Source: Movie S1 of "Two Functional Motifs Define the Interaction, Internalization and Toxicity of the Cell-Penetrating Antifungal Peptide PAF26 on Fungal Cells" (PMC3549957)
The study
The authors treat several fungi with PAF26, a six-amino-acid peptide (RKKWFW), and with two altered versions of it. They use fluorescently labelled peptides and live-cell confocal imaging to study how different parts of the sequence affect the peptide's interaction with fungal cells and its activity.

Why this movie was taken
It follows the unaltered peptide over time in living conidia and conidial germlings of the human pathogen Aspergillus fumigatus. Red is PAF26 labelled with tetramethyl-rhodamine (TMR), applied at 5 µM. Green is histone H1-GFP, which labels nuclei. Left panel: merged red and green fluorescence. Right panel: the same cells with brightfield optics; in the frames the fluorescence is overlaid on it. Confocal time-lapse at room temperature, one frame every 4.8 s for about 25 min. The printed clock runs from 5.00 to 29.32 min and counts from peptide addition. A scale bar is drawn, but its length is not given in the movie caption (the related still figure uses 10 µm).

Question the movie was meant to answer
Where is the labelled peptide in or on the cells over time, and do the cells and their nuclei change during treatment?

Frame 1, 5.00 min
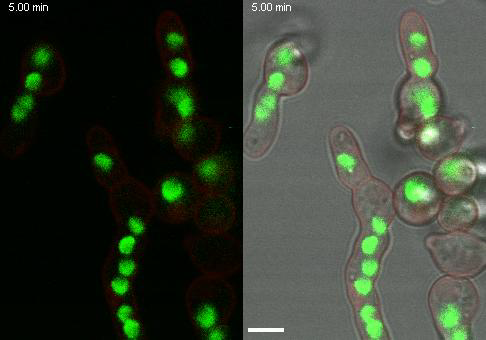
These are young *Aspergillus fumigatus* cells: swollen conidia, some still round and others that have put out germ tubes. Each cell is enclosed by a chitin- and glucan-rich wall over a plasma membrane. Germ tubes normally grow at their tips, fed by secretory vesicles, while nuclei divide within a shared cytoplasm, so one germling holds several nuclei. Histone H1-GFP binds chromatin and so reports whether nuclei stay intact.

PAF26 joins a cationic half (RKK) to a hydrophobic, aromatic half (WFW). The positive charges probably draw it to the negatively charged cell envelope, and the aromatic residues could then insert into membrane. The experiment asks whether the peptide stays there or enters, and whether entry accompanies damage.

Five minutes after addition, PAF26 is mainly at the cell periphery, tracing a faint, thin outline around conidia and germ tubes, with little inside. Light microscopy cannot separate wall from membrane here. The hazier signal in some round conidia may be surface label above or below the focal plane. H1-GFP remains confined to compact nuclei, lined up along the longest germling, and cell outlines are smooth, so most cells look structurally intact. One cell shows no nucleus, which may be out of focus or already lost.

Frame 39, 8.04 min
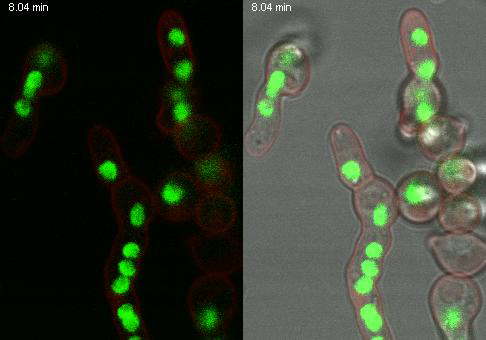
The cells are still alive and active while PAF26 gathers on their surface. The peptide outlines conidia and germ tubes a little more strongly than before. One small patch, about twice as bright as the nearby envelope, also sits inside or against one wall of the longest germling, just below its three middle nuclei. It is clear from about 6 min and may be an early endomembrane store. Elsewhere there is no clear interior accumulation, so binding to the envelope outpaces entry. PAF26 also marks the junction between the short germ tube and the swollen conidium at its base, possibly a septum, although two overlapping surfaces would look similar.

Nuclei keep moving separately. In the longest germling, one nucleus stretches and travels out of the narrow neck into the conidial body, while its next neighbour shifts the other way. The nucleus in the short germ tube edges toward the tip with a pointed leading end until about 7 min, then reverses toward its base within a minute. Opposed and reversing movements argue against bulk cytoplasmic flow. In *Aspergillus nidulans*, dynein is needed to distribute nuclei (PMC6065395), so that ATP-dependent machinery probably still works here. H1-GFP stays compact in most nuclei; dimming in some conidia could simply be nuclei leaving focus.

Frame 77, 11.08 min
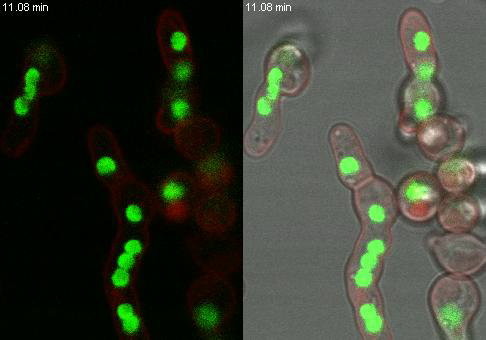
PAF26 is now entering at least one cell. In the round conidium beside the longest germling, faint peptide signal next to the nucleus builds from about 9 to 10 min, then brightens fastest in the last minute, becoming a patch much stronger than the cell's own rim. Because the patch is confined and H1-GFP stays compact beside it, the peptide is probably held in a vacuole or other endomembrane compartment, perhaps after endocytosis. A freely leaking membrane should instead flood the cytoplasm, although local entry through damaged membrane remains possible. No vacuole or membrane marker is present to decide.

Two neighbouring conidia also become hazier inside, which may be early uptake or out-of-focus surface label. Germlings still carry peptide mainly on their envelopes, so uptake timing varies between cells. Their nuclei remain condensed and shift only slightly; one stays stretched through the neck of the separate germling. Entry has therefore begun without visible nuclear breakdown.

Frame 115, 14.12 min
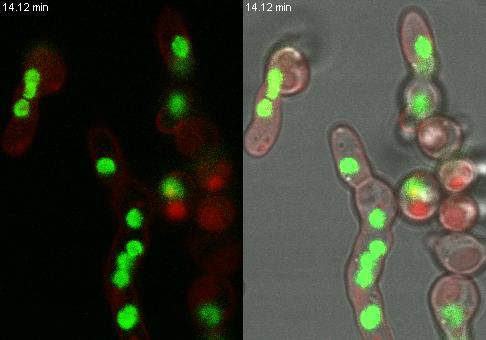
PAF26 is now entering more cells, in two patterns. In the conidium that took it up first, the bright patch stays confined, consistent with a vacuole or other compartment, and a smaller peptide spot now overlaps the nucleus, perhaps above or below it. An adjacent conidium develops similar patches from about 12 min, while the one beside that fills more evenly.

The separate germling behaves differently. Its interior stays dim until about 12.6 min, then peptide rises almost together in conidium and germ tube, reaching half its new level by about 13.1 min and most of it by 14 min. A diffuse rise within about a minute could mean a transiently leaky plasma membrane or release from an unseen store; nothing here separates these. Its in-focus nuclei remain compact, so entry precedes visible chromatin breakdown.

The longest germling still holds peptide mainly at its envelope, apart from the small patch below its middle nuclei. In the upper germling, the two tube nuclei close together, the apical one moving back from the tip and the one at the neck moving forward, so transport probably still works there, although slight haze inside its tube may signal early entry.

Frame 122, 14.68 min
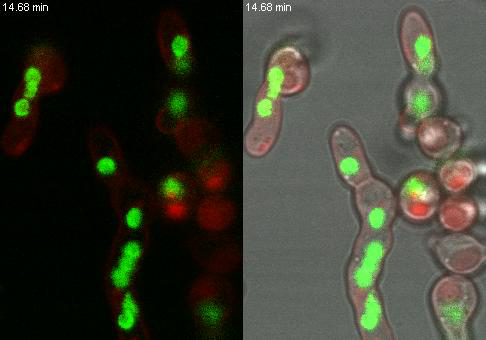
In the longest germling, nuclei are still being rearranged while PAF26 stays mostly on the envelope and the interior is largely dark. Its lowest visible body is a pair of nuclei, distinguishable since the start. They overlap side by side until about 14.5 min, then swing into line along the tube within roughly 15 s as the upper one moves toward the cluster above. Such quick realignment suggests motors still haul nuclei along microtubules, so this cell is probably still energised. The upper nucleus also shows a tapered end, but focus drifts in these same frames, so the taper is weaker evidence for pulling. The three clustered nuclei blur into one bar for the same reason and need not have moved.

The separate germling, already filled with peptide, shows no comparable nuclear travel, which would fit lost transport, though half a minute is too short to be sure. Its H1-GFP stays in compact nuclei; another nucleus appears briefly in its conidium only because focus shifts.

In the conidium that took up peptide first, the large patch remains confined. The smaller spot now lies at the nuclear edge facing that patch, favouring a separate compartment over peptide bound to chromatin, though refocusing could contribute.

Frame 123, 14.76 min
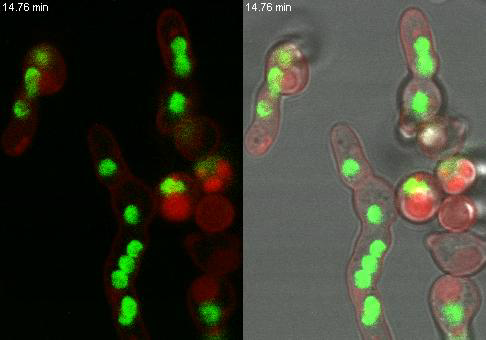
Nothing biological need have changed in these 4.8 s. Every cell alters at once, so the focal plane has moved, and the new section shows better where PAF26 already was. In the conidium that took it up first, peptide fills a large round body with a distinct edge, pressed against the nucleus but separate from it. Its neighbour holds two such bodies beside a dim nucleus. Rounded, bounded shapes strengthen the case for vacuoles, though no vacuole marker confirms it. The next conidium remains evenly filled, as if peptide were spread through its cytoplasm.

The longest germling still has a thin peptide outline around a largely dark interior, so its membrane is probably still a barrier. The upper germling's tube also shows a clearer rim, making its earlier haze weaker evidence for entry.

The longest germling's middle cluster is plainly three compact nuclei in this plane. Its lowest pair keeps its new lengthwise alignment although the tapered end is gone, so the realignment is real while the taper probably owed something to focus.

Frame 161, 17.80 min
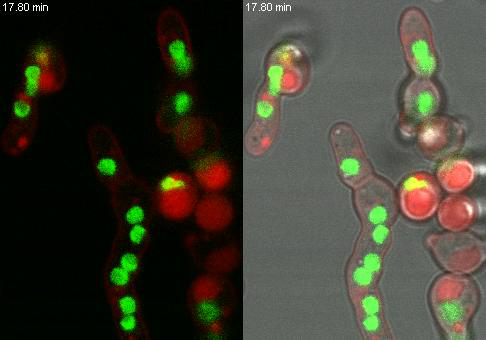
The cells are gathering PAF26 into fewer, larger compartments. In the conidium with two peptide-filled bodies, these touch, then merge by about 16.3 min into one rounded body, as fusing vacuoles would, although a shift in focus could contribute. In the first conidium to take up peptide, the large body stays bounded beside a flattened nucleus. The evenly filled conidium brightens steadily, so it may hold one very large vacuole instead of peptide-flooded cytoplasm. The large swollen cell beyond it also builds up a rounded peptide body next to its nucleus.

In the separate germling, peptide concentrates into a large round body in the conidium, a second spot overlapping a nucleus above it, and spots in the germ tube, while the tube's diffuse signal weakens. A cell clearing peptide into vacuoles probably still works, which argues against lasting membrane failure there.

In the longest germling, the interior stays mostly dark, and one nucleus leaves the cluster to pair with its neighbour in the conidial body by about 16.3 min. The two lowest nuclei, already separate before this, move slightly apart along the tube, so no division is needed to explain them. Active nuclear transport therefore probably continues.

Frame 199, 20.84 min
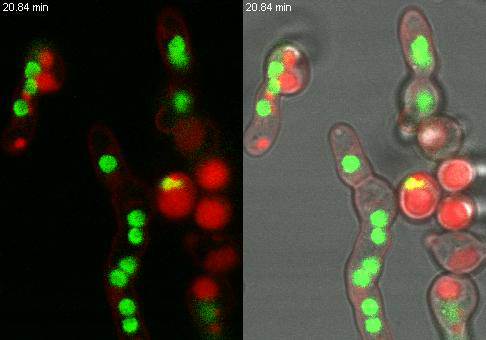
The conidia that have taken up PAF26 keep loading it into compartments they already have. The evenly filled conidium brightens most, gaining steadily over the three minutes until it nearly matches its neighbour. A smooth, gradual rise with no sudden flood fits continuing uptake into one very large vacuole, though slow filling of the cytoplasm would look similar. In the first conidium to take up peptide, the large body barely changes, so uptake there may be near a plateau. Its nucleus stays flattened against that body, and its H1-GFP signal fades by about a quarter while peptide signal over it grows. Nuclei of the longest and upper germlings hold steady, so general bleaching does not explain this; early chromatin loss, a local change of focus or quenching of GFP by nearby TMR could.

The separate germling's conidium shows its second peptide body more clearly. That body comes and goes with focus, so it is probably not newly formed.

The longest germling still keeps most of its interior free of peptide. Its nuclei stay compact and paired and shift only slightly, without the earlier long-distance travel. Transport may have slowed, but a pause is also possible, so this alone does not show lost energy supply.

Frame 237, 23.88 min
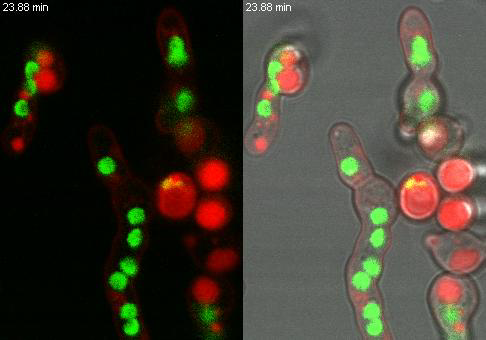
The first conidium to take up PAF26 is now probably losing peptide from its store into the cytoplasm. From about 21 to 24 min the large body dims by roughly a fifth while the thin layer around it holds, so by about 23.7 min that layer outshines the body. Its neighbours keep brightening, so a general loss of signal is unlikely, although self-quenching or bleaching of concentrated TMR or a small focus change could contribute. H1-GFP in this cell continues the steady decline of the previous minutes, shrinking to a dimmer, broken strip, while nuclei in the neighbouring germling stay bright. Chromatin may be deteriorating as peptide surrounds it, but compression or GFP quenching could also explain it.

In the longest germling, the peptide patch between the middle and lowest nuclear pairs brightens at about 22 min. It has sat there since the first minutes, so this is further loading or sharper focus, not first entry. The rest of the interior stays dark and nuclei remain compact; the pair in the conidial body draws slightly apart, so some movement continues.

In the separate germling, the larger peptide body in the conidium rounds up and the tube keeps discrete spots, supporting continued compartmental storage.

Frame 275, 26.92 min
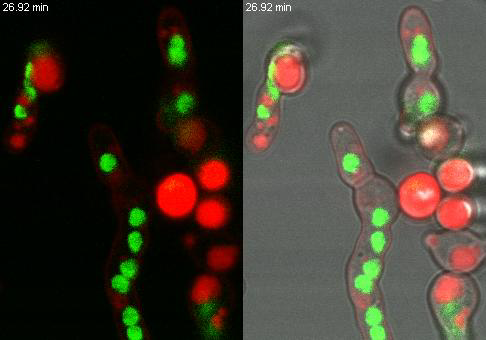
The conidium that took up PAF26 first now probably loses its remaining internal barriers and dies. At 24.36 to 24.44 min, brighter peptide spreads from the nuclear side over its large body; by the next frame, at 24.52 min, signal through the whole cell jumps by nearly half, and by about 25 min it reaches the detector's limit and stays there. Neighbours change little at that step, ruling out a simple focus change, and the cell does not swell. Signal brighter than the old store suggests that the plasma membrane also gave way, admitting external peptide that binds newly exposed internal sites, although TMR dequenching after vacuole rupture could contribute. More than half of its H1-GFP had already faded before the flood; only a faint residue remains, consistent with nuclear breakdown or quenching.

In the separate germling, the two peptide bodies in the conidium join at about 25.5 min and round up by about 26 min, as fusing vacuoles would. Its nuclei look thin or wedge-shaped around peptide compartments, perhaps compressed, though focus affects their outline. Small peptide spots become clear beside the upper germling's nuclei, suggesting uptake into compartments, while the longest germling remains mostly dark inside with compact nuclei.

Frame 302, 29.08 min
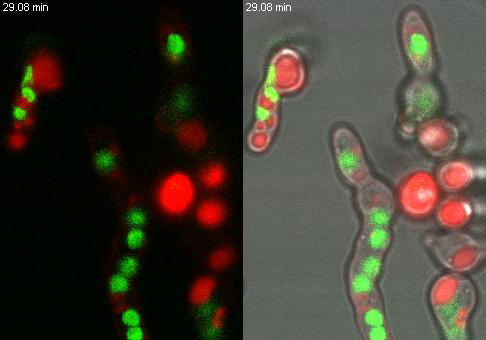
No further cell visibly fails here, so rupture of the first conidium to take up PAF26 remains a single-cell event. It stays full of peptide, with only a faint H1-GFP residue even as focus moves through other depths. By contrast, the same refocusing at about 27.6 min brings H1-GFP into view at the edge of one brightly filled neighbour and within the dimmer conidium beyond it. Those cells therefore still keep chromatin, probably pushed aside by large peptide-filled vacuoles.

In the separate germling, the final focal plane shows a row of rounded peptide compartments between nuclei, some with their own edges in brightfield. Two tube nuclei look compact and rounded in this plane, so the thin shape they showed at other depths is partly a matter of focus.

In the longest germling, the nuclear pair in the conidial body draws together by about 28 min, so limited movement persists. Small peptide spots are now also visible near its neck and nuclei, so slow loading seems to extend beyond the older patch lower in the tube, though the general dimming at the end is defocus, not peptide loss.

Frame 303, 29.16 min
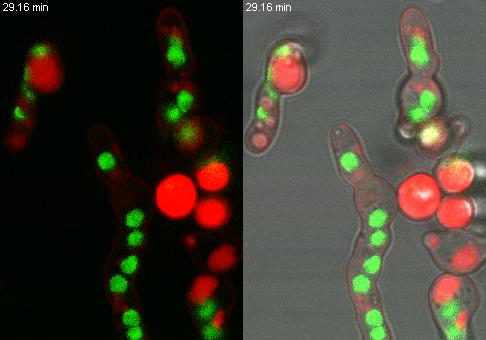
Nothing biological need have changed in these 4.8 s: all the cells alter together as focus returns, which confirms that the earlier dimming was defocus. The sharper plane shows how far apart the cells now are. The ruptured conidium is filled with PAF26 from edge to edge and has no distinct nucleus. One bright neighbour still carries a cap of H1-GFP at its margin, and the dimmer conidium beyond it has H1-GFP overlapping its peptide, so both probably retain chromatin.

The upper germling has two compact nuclei in its conidium, with small peptide spots near the neck and toward the tip, supporting slow uptake into compartments. In the separate germling, H1-GFP curves around the large peptide body, consistent with nuclei pressed aside by a swollen vacuole.

The longest germling keeps compact nuclei, a thin peptide outline and only faint internal patches, so its membrane probably remains largely a barrier. Peptide at the surface alone has therefore not visibly damaged its nuclei.

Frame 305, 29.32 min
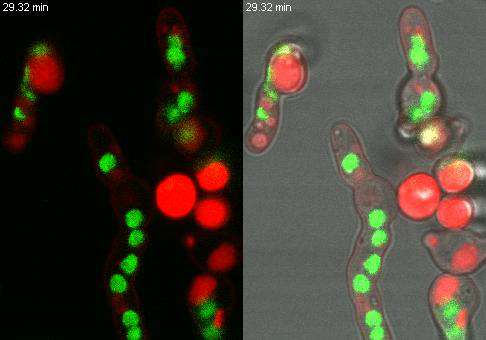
The system shows no real change over these last 10 seconds. One nucleus in the upper germling's conidium dims and partly recovers while nuclei in the longest germling stay bright, so a slight focus shift or tilt explains it better than chromatin loss. The ruptured conidium remains full of PAF26 with no distinct nucleus.

The movie ends with cells at different stages: peptide mostly on the envelope with a few internal patches and compact nuclei (longest germling), small internal spots (upper germling), large rounded stores beside H1-GFP (separate germling), and complete filling with H1-GFP almost gone. Only one cell was seen going from store to filling, so the stages probably form a sequence, but this is inferred. PAF26 is reported elsewhere to enter hyphae, accumulate in vacuoles and then be released into the cytosol, followed by cell death (PMC7765500), which fits. The upper germling has lengthened at its tip by a little under a tenth of the scale bar during the movie, so surface peptide and small stores have not stopped all growth. Storage may therefore delay killing, though the compartments are unmarked and no untreated cells are shown.

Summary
PAF26 first binds the envelope of *A. fumigatus* cells, probably through its positive charges, and mostly enters later, at a time that differs between cells. At 5 min it outlines conidia and germ tubes around compact H1-GFP nuclei. From about 9 to 10 min, one round conidium gathers peptide in a bounded patch beside its nucleus, and others follow by 14 min. Peptide bodies then enlarge and appear to fuse (about 16 and 25.5 min), as vacuoles would, and nuclei come to lie flattened or curved against some of them. In the first conidium to load, H1-GFP fades steadily from about 17 min, and from about 21 min the store dims until the layer around it is brighter. At 24.5 min peptide abruptly fills that cell, so internal barriers, and probably the plasma membrane, have failed. The longest germling has a small peptide patch from about 6 min, but otherwise a mostly dark interior and compact, moving nuclei to the end. The upper germling's tip still advances slowly. Storage may therefore hold peptide away from the cytoplasm until the store leaks and fails.

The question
The movie answers this partly. Peptide location is clear: on the envelope at 5.00 min, in internal patches of some conidia at 14.12 min, in rounded bodies at 17.80 min, and throughout one conidium from about 25 min (seen at 26.92 and 29.32 min). Nuclei stay compact in cells with mainly surface peptide and often persist beside loaded compartments. Only one cell shows near-complete H1-GFP loss, most of it before filling. Wall versus membrane binding, vacuole identity and the route of entry remain unresolved. Death is inferred, as there is no viability dye, and untreated cells are not shown.

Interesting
1. Neighbouring cells load very differently: several round conidia fill strongly while the longest, many-nucleated germling and the upper germling load little. Endocytosis or vacuole volume may vary with developmental stage. The difference is clear, but the link to stage is weak because the separate germling fills within about a minute near 13 min and then stores peptide well. Score many staged cells with FM4-64 and an endocytosis inhibitor.

2. Peptide bodies appear to fuse and swell against nuclei. This could be protective storage or early damage. I am fairly confident of the merging, less so of vacuole identity or compression. Image a vacuolar-membrane marker in three dimensions, and test vacuole-fusion mutants.

3. In the cell that ruptures, H1-GFP starts fading about seven minutes before the flood and the store dims about three minutes before it, so slow leakage and nuclear decline may precede rupture. Nuclei elsewhere hold their signal, including in the peptide-loaded separate germling, so bleaching is unlikely. Confidence is moderate for the order and low for the cause: it is one cell, and focus, or quenching of GFP by TMR or of TMR by itself, may contribute. Light absorbed by concentrated TMR could also trigger rupture. Compare unlabelled peptide and sparse illumination, using a death dye with vacuolar and cytosolic markers.

